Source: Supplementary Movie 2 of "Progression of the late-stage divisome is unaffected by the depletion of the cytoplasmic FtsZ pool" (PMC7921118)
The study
The authors use the antibiotic ADEP, which activates the bacterial peptidase ClpP to degrade the division protein FtsZ and so lowers the cytoplasmic FtsZ pool, to test what role this pool plays at different stages of cell division in rod-shaped bacteria.

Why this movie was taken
It is one of several time-lapse examples of growing Bacillus subtilis strain 2020 treated with 0.25 µg/ml ADEP2, a dose that makes cells filament. The strain carries GFP-FtsZ at an ectopic locus, induced by xylose. Single panel: phase contrast (grey) overlaid with GFP-FtsZ (green). Cells lie on agarose containing ADEP; imaging began about 15–20 min after ADEP was added. Division time on these slides is about 30–45 min. The open and filled arrowheads were added by the authors to mark FtsZ rings they follow. The printed clock runs from 0 to 120 min over 25 frames (about 5 min apart if evenly spaced). The last frame shows no visible green; it may be phase contrast only, but this is not stated for this movie. Scale bar 5 µm.

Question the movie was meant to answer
What happens over time to each marked FtsZ ring, and to the cell at that site, during ADEP treatment?

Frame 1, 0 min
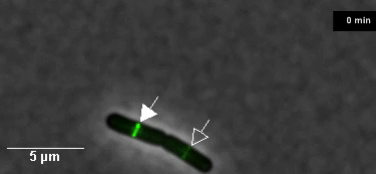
These are two sister cells of *B. subtilis*, still joined end to end at a notch where the previous division has made, or nearly made, new poles. The notch carries no GFP-FtsZ band, so FtsZ has probably already left that site. Each cell, roughly 3.5–4 µm long, has placed its next division site at its own middle, where GFP-FtsZ forms a band across the cell: a Z-ring seen edge-on.

FtsZ is a tubulin-like GTPase. In normal cells its short filaments treadmill around midcell, constantly exchanging subunits with the cytoplasmic pool. In other work, this treadmilling condenses the ring and is needed to start constriction, but becomes dispensable once the wall-building enzymes arrive (PMC8079713); those enzymes then move by their own wall synthesis rather than with FtsZ (PMC10994842). ADEP opens the ClpP barrel and frees it from its partner ATPases, so it degrades FtsZ and drains that pool. The experiment asks whether a ring can survive and finish division once its supply falls, and whether that depends on how far it has matured.

After 15–20 min of drug, both rings are still present but unequal. The ring marked by the filled arrowhead is bright and compact, while its sister's (open arrowhead) is faint. The faint one may be younger, or already losing subunits; one frame cannot separate these. Neither site is visibly constricted, though early septal ingrowth could escape phase contrast.

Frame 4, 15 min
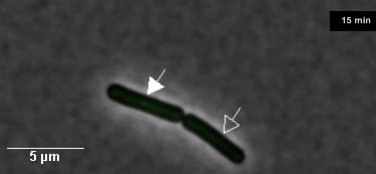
The two rings part ways by maturity. The faint ring (open arrowhead) is gone as a band by 5 min without visible narrowing, leaving only a broad, weak haze of GFP-FtsZ around midcell that evens out by 15 min, so it fell apart rather than closed. The bright ring (filled arrowhead) persists and shrinks inward, from roughly 0.85 µm across to 0.7 µm at 5 min and 0.5 µm at 10 min, while staying as bright at its centre. By 15 min only a trace barely above the cytoplasm remains there. That is how a ring riding the edge of an ingrowing septum behaves.

Probably the faint ring still depended on fresh subunits from the pool ADEP is draining, whereas the bright one already had its wall-synthesis machinery engaged. Its near-disappearance fits completed closure, but collapse partway is possible. The smooth outline cannot decide: *B. subtilis* builds a flat cross-wall before splitting it, so a notch should appear here later if the septum finished.

Growth continues: the pair lengthens by about a third, and the old junction between the sisters deepens as their poles round.

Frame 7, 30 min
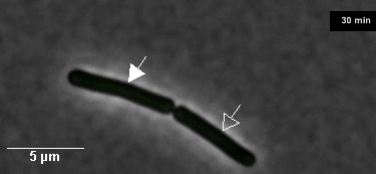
The cells keep growing but assemble no new Z-rings: each lengthens by about a third in 15 minutes, to roughly 6.5-7 µm, without a GFP-FtsZ band anywhere. Elongation of the side wall does not need FtsZ, so mass and length rise while division initiation is blocked. The diffuse GFP-FtsZ dims to about 60% of its brightness at 15 min. Growth alone would dilute it only to about 75% even if no FtsZ were made, so label is also being removed, as expected if ClpP is draining the pool, though bleaching could contribute.

At the filled arrowhead, the last trace of the ring is gone by 20 min. By 30 min the cell bends slightly at this site, but there is no clear notch, and a bend alone is weak evidence for a cross-wall. The diffuse signal is no help: it dips here, but just as much at the open-arrowhead site. That site remains smooth, with no sign of a septum.

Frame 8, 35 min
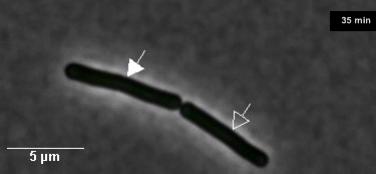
Both cells keep elongating at a normal pace but still assemble no Z-ring. Each adds roughly 7-10% in 5 minutes, reaching about 8 µm (filled arrowhead) and 6.7 µm (open). That rate would double length in about 35-50 minutes, close to the usual division time here, so side-wall synthesis is running normally without division. GFP-FtsZ remains dim and diffuse, with no band at midcell or at the quarter positions. ClpP is probably still holding the pool below what a new ring needs.

At the filled arrowhead the slight bend persists without a clear notch. If a cross-wall did close there, it divides the rod into two compartments of about 4 µm, the length at which each cell carried a midcell ring at the start; neither compartment shows one now. Splitting of that wall by hydrolases would be the next visible step. The open-arrowhead site stays smooth, consistent with a ring lost before making a septum.

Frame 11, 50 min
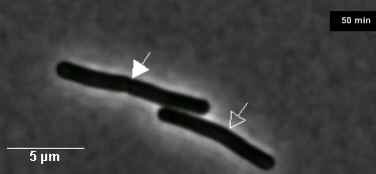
The sisters finish separating at their old junction and slide past each other. Their new poles slip out of line by 40 min and overlap by about 3 µm at 50 min. That septum carried no FtsZ band at the start, so the remaining step is probably autolysins cutting the shared wall, which needs no FtsZ ring. Continued elongation then likely drives the freed poles past one another.

Both cells keep lengthening, to about 10 µm (filled arrowhead) and 8.3 µm (open), with no new GFP-FtsZ band. The diffuse GFP-FtsZ keeps fading, to little more than a quarter of its starting level, through some mix of degradation, dilution by growth and bleaching. At more than twice their starting length, the cells still lack a ring, so a shortage of FtsZ, not insufficient growth, probably blocks new divisions.

At the filled arrowhead, a slight indentation may be starting at the kink between two roughly 5 µm halves, but it is not yet a clear notch. The open-arrowhead cell now bends near its marked site too while staying smooth, so a bend by itself says little about a cross-wall.

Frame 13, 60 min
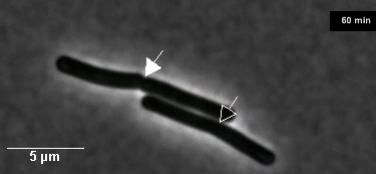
The filled-arrowhead cell now bends sharply at the site where its ring shrank inward, with a shallow indentation on its outer side. A hinge between two roughly 6 µm halves is what a completed cross-wall beginning to be split by autolysins would produce, so this strengthens the case that the ring finished its septum. It is not yet proof: the halves remain joined, and the sister's free pole has reached the underside of this kink, where contact could add to the bending, although the kink came first. At the open-arrowhead site the cell only curves gently, its outline smooth.

Both cells keep elongating without any GFP-FtsZ band, to about 12 µm (filled) and 9.5 µm (open), so side-wall growth continues while FtsZ probably stays too scarce to start a ring. Their outer poles hardly move, so this growth drives the freed inner poles past each other, about doubling the overlap to 6 µm.

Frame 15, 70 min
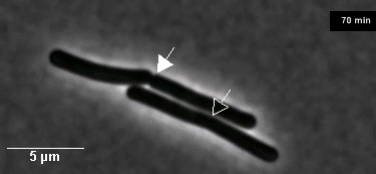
The filled-arrowhead cell is now splitting at the site where its ring shrank inward. By 65 min the halves step out of line, and by 70 min a distinct notch separates two rounding shoulders, with the outline cut in from both sides. This is the start of new poles, as expected when autolysins cleave a finished cross-wall from its edge inward. It makes completed septation much more likely than collapse partway: this ring probably closed despite the falling FtsZ pool. The sister's pole has pushed past the hinge and lies against one half, so pressure may add to the offset, but bending alone would not round both ends.

The open-arrowhead site is still smooth and only gently curved, with no septum visible more than an hour after its ring disappeared.

Both cells lengthen by roughly 13-18% in 10 minutes, to about 14 and 10.8 µm, with no visible GFP-FtsZ band, including in the filled-arrowhead halves, now about 7 µm each. The diffuse label has faded to about a sixth of its starting level. A ring as strong as the first bright one should still show, but one as weak as the faint ring could now go unseen.

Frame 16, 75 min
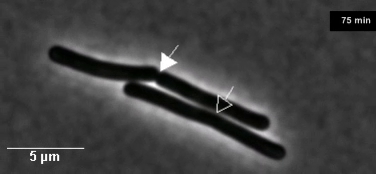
The filled-arrowhead cell continues to separate into two daughters at the site of its old ring. The shoulder of one half now stands clear of the other as a blunt, rounded end, and a wedge of open space has appeared on the inner side of the hinge, opposite the notch. Autolysins are probably still cutting the shared cross-wall from its rim inward while wall tension rounds the new poles. The halves still touch, and pressure from the sister's pole, now about 2 µm past the hinge, may widen the offset.

Both cells lengthen by roughly 6-7% in 5 minutes, to about 15 µm (two halves of 7-8 µm) and 11.5 µm. That would double their length in about 50 minutes, slower than the roughly 36 minutes of the first half hour, so side-wall growth continues at a reduced pace. No GFP-FtsZ band is visible in either. The open-arrowhead site keeps its full width and only a gentle bend, so this cell remains a single filament as far as its outline shows, although phase contrast could miss an unsplit wall.

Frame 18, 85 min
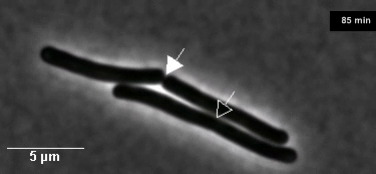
The filled-arrowhead cell has nearly finished separating into two daughters at its old ring site. By 85 min a blunt new pole and a rounder one face each other across a cleft, meeting only over a narrow contact, as expected if autolysins have cut most of a finished cross-wall. The inner wedge has widened, and the sister lies clear of the hinge itself, so direct pressure at that point cannot explain two separate ends. The sister still touches the neighbouring half, though, and may lever the joint open.

Growth holds its slower pace, with a doubling time still near 50 minutes: the daughters reach about 8 and 9 µm and the open-arrowhead filament nearly 13 µm, each up roughly 13% in 10 minutes. That filament now curves at both ends, probably because it is elongating while held against its neighbours. It stays full width at its marked site, and no GFP-FtsZ band is visible in any cell. The same drug-treated pair thus shows division nearly completed at one ring site, but no visible division at the other.

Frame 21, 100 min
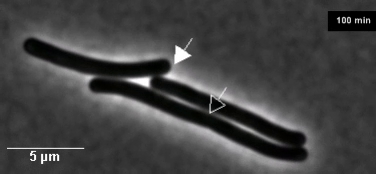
The filled-arrowhead division is now complete: the two daughters come apart and slide past each other. Their ends still meet at the cleft at 90 min, step further out of line by 95 min, and overlap by about 1.4 µm at 100 min, each with its own rounded pole. Autolysins have probably cut the last shared wall, letting elongation push the freed poles past one another, as at the older junction. Both daughters keep growing without visible lysis, so their new poles must be sealed. This practically rules out collapse partway: the ring finished its septum during ADEP treatment.

The open-arrowhead cell has reached about 15 µm, roughly four times its starting length, yet stays full width at its marked site, with only a gentle S-bend.

The daughters reach about 10 and 11 µm, and all three cells gain around 17% in 15 minutes, about half the gain of the first 15 minutes. None shows a GFP-FtsZ band, although the label is now so dim that only a strong ring would stand out. The finished division has not been followed by another.

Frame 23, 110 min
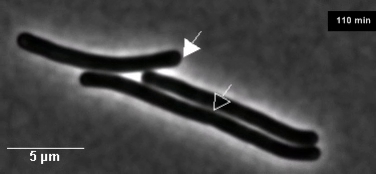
The two daughters from the filled-arrowhead division keep sliding apart as independent cells, their overlap growing steadily from about 1.4 to 2.5 µm. Each new pole stays rounded, and open space now lies beside the contact where one daughter's pole rests against the other's flank. Elongation along their side walls probably drives this, since no wall joins them any longer.

The daughters reach about 11 and 12 µm and the open-arrowhead filament about 16.5 µm, each up roughly 10-12% in 10 minutes. That would double their length in a little over an hour, well slower than at the start. Growth therefore goes on after nearly two hours of ADEP but has lost pace. In other work, low ADEP doses also leave biomass production running for hours while FtsZ is degraded (PMC7327170). No cell shows a GFP-FtsZ band, though the label is almost gone; a pool too small to start a ring remains the likeliest block.

At the open arrowhead the filament has a slight angle but keeps its full width, with no notch. Similar bending elsewhere in these crowded cells makes it weak evidence for a septum.

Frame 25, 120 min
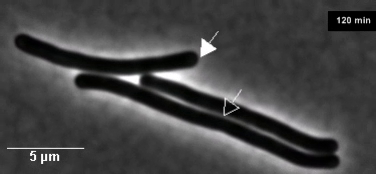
All three cells keep elongating without another division: the filled-arrowhead daughters reach about 12 and 13.5 µm, and the open-arrowhead filament about 18 µm, over four times its starting length. The daughters' overlap grows to nearly 4 µm as their sealed, rounded poles slide further apart. Gains of roughly 9-12% in 10 minutes keep the doubling time a little over an hour, nearly twice that of the first half hour. Crowding, nutrient or oxygen limits on the agarose, or ClpP degrading other proteins might contribute.

At the open arrowhead the filament still has its full width, with no notch nearly two hours after its ring vanished. GFP-FtsZ has faded gradually to almost nothing and is as dim at 115 min as in this last image, so neither can show whether a weak ring has reassembled.

In this pair, then, the compact ring that shrank inward completed division, while the faint ring dispersed without visible division. Probably constriction, once engaged, needs less of the cytoplasmic FtsZ pool than ring assembly and early maintenance do. That fits other work in which arresting treadmilling stops young rings but not those that already hold the septal enzyme PBP2B (PMC8079713).

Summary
Bacterial division needs FtsZ, a tubulin-like GTPase whose treadmilling filaments form a midcell ring and start septal wall synthesis. ADEP makes ClpP degrade FtsZ, draining the pool that supplies those filaments. At 0 min two sister cells, still joined at an older division site, each carried a midcell GFP-FtsZ ring, one bright and one faint. The faint ring was gone as a band by 5 min without visible narrowing. The bright ring shrank inward by 10 min, left only a trace at 15 min and was gone by 20 min. The sisters separated at their old junction (40–50 min). The bright-ring cell bent at its ring site, notched at 65–70 min and became two daughters with rounded poles by 95–100 min. The other cell grew into a filament of about 18 µm. Side walls kept elongating, but the doubling time lengthened from about 36 min to a little over an hour. No new ring was seen and no new division followed, probably because FtsZ stayed too scarce to start one.

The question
The filled-arrowhead ring constricted and its site divided: the ring narrowed over 0–10 min, the cell notched by 70 min, and two separate poles were present by 100 min. The open-arrowhead ring dispersed by 5 min, and its site stayed full width through 120 min. The movie clearly answers what happened to each ring and to the cell's outline. It only partly explains why. Greater maturity of the bright ring is an inference from its compactness and later shrinkage, with one ring of each kind and no untreated control. It agrees with other work in which rings that already hold the septal enzyme PBP2B usually keep constricting after treadmilling is arrested, while younger rings stop (PMC8079713). Septum closure is inferred from later separation, and phase contrast could miss an unsplit or partial wall at the open arrowhead. GFP-FtsZ faded steadily, to about a sixth by 70 min and almost nothing by 115 min, so a weak new ring after about an hour could have gone unseen; degradation, dilution and bleaching cannot be separated here.

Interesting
The bright ring disappeared by 20 min, but its site first notched at 65–70 min. Companion ADEP movies show delays of roughly 20 to 45 min. In one of them, with a different strain and half the dose, the septal enzyme PBP2b stays at the site for some 25 min after FtsZ has left. Septal synthesis may therefore finish without FtsZ, with slow autolysin splitting adding to the delay. The delay is clear; its cause is uncertain. A membrane dye, fluorescent D-amino acids and an untreated control would date closure and splitting.

The ring narrowed from about 0.85 to 0.5 µm in 10 min, roughly 0.04 µm/min, while FtsZ was probably falling. Septal enzymes may sustain constriction once it starts; arresting treadmilling slows but does not stop it (PMC8079713). Confidence is low with so few time points; faster imaging across ADEP doses, with FtsZ levels measured, would test this.

Sisters of similar length had very unequal rings at 0 min. Ring assembly may vary between sisters, or ADEP may already have weakened one. Either is plausible. Imaging before and during drug addition, with a late division protein such as Pbp2B labelled, would separate natural asynchrony from drug-driven loss.

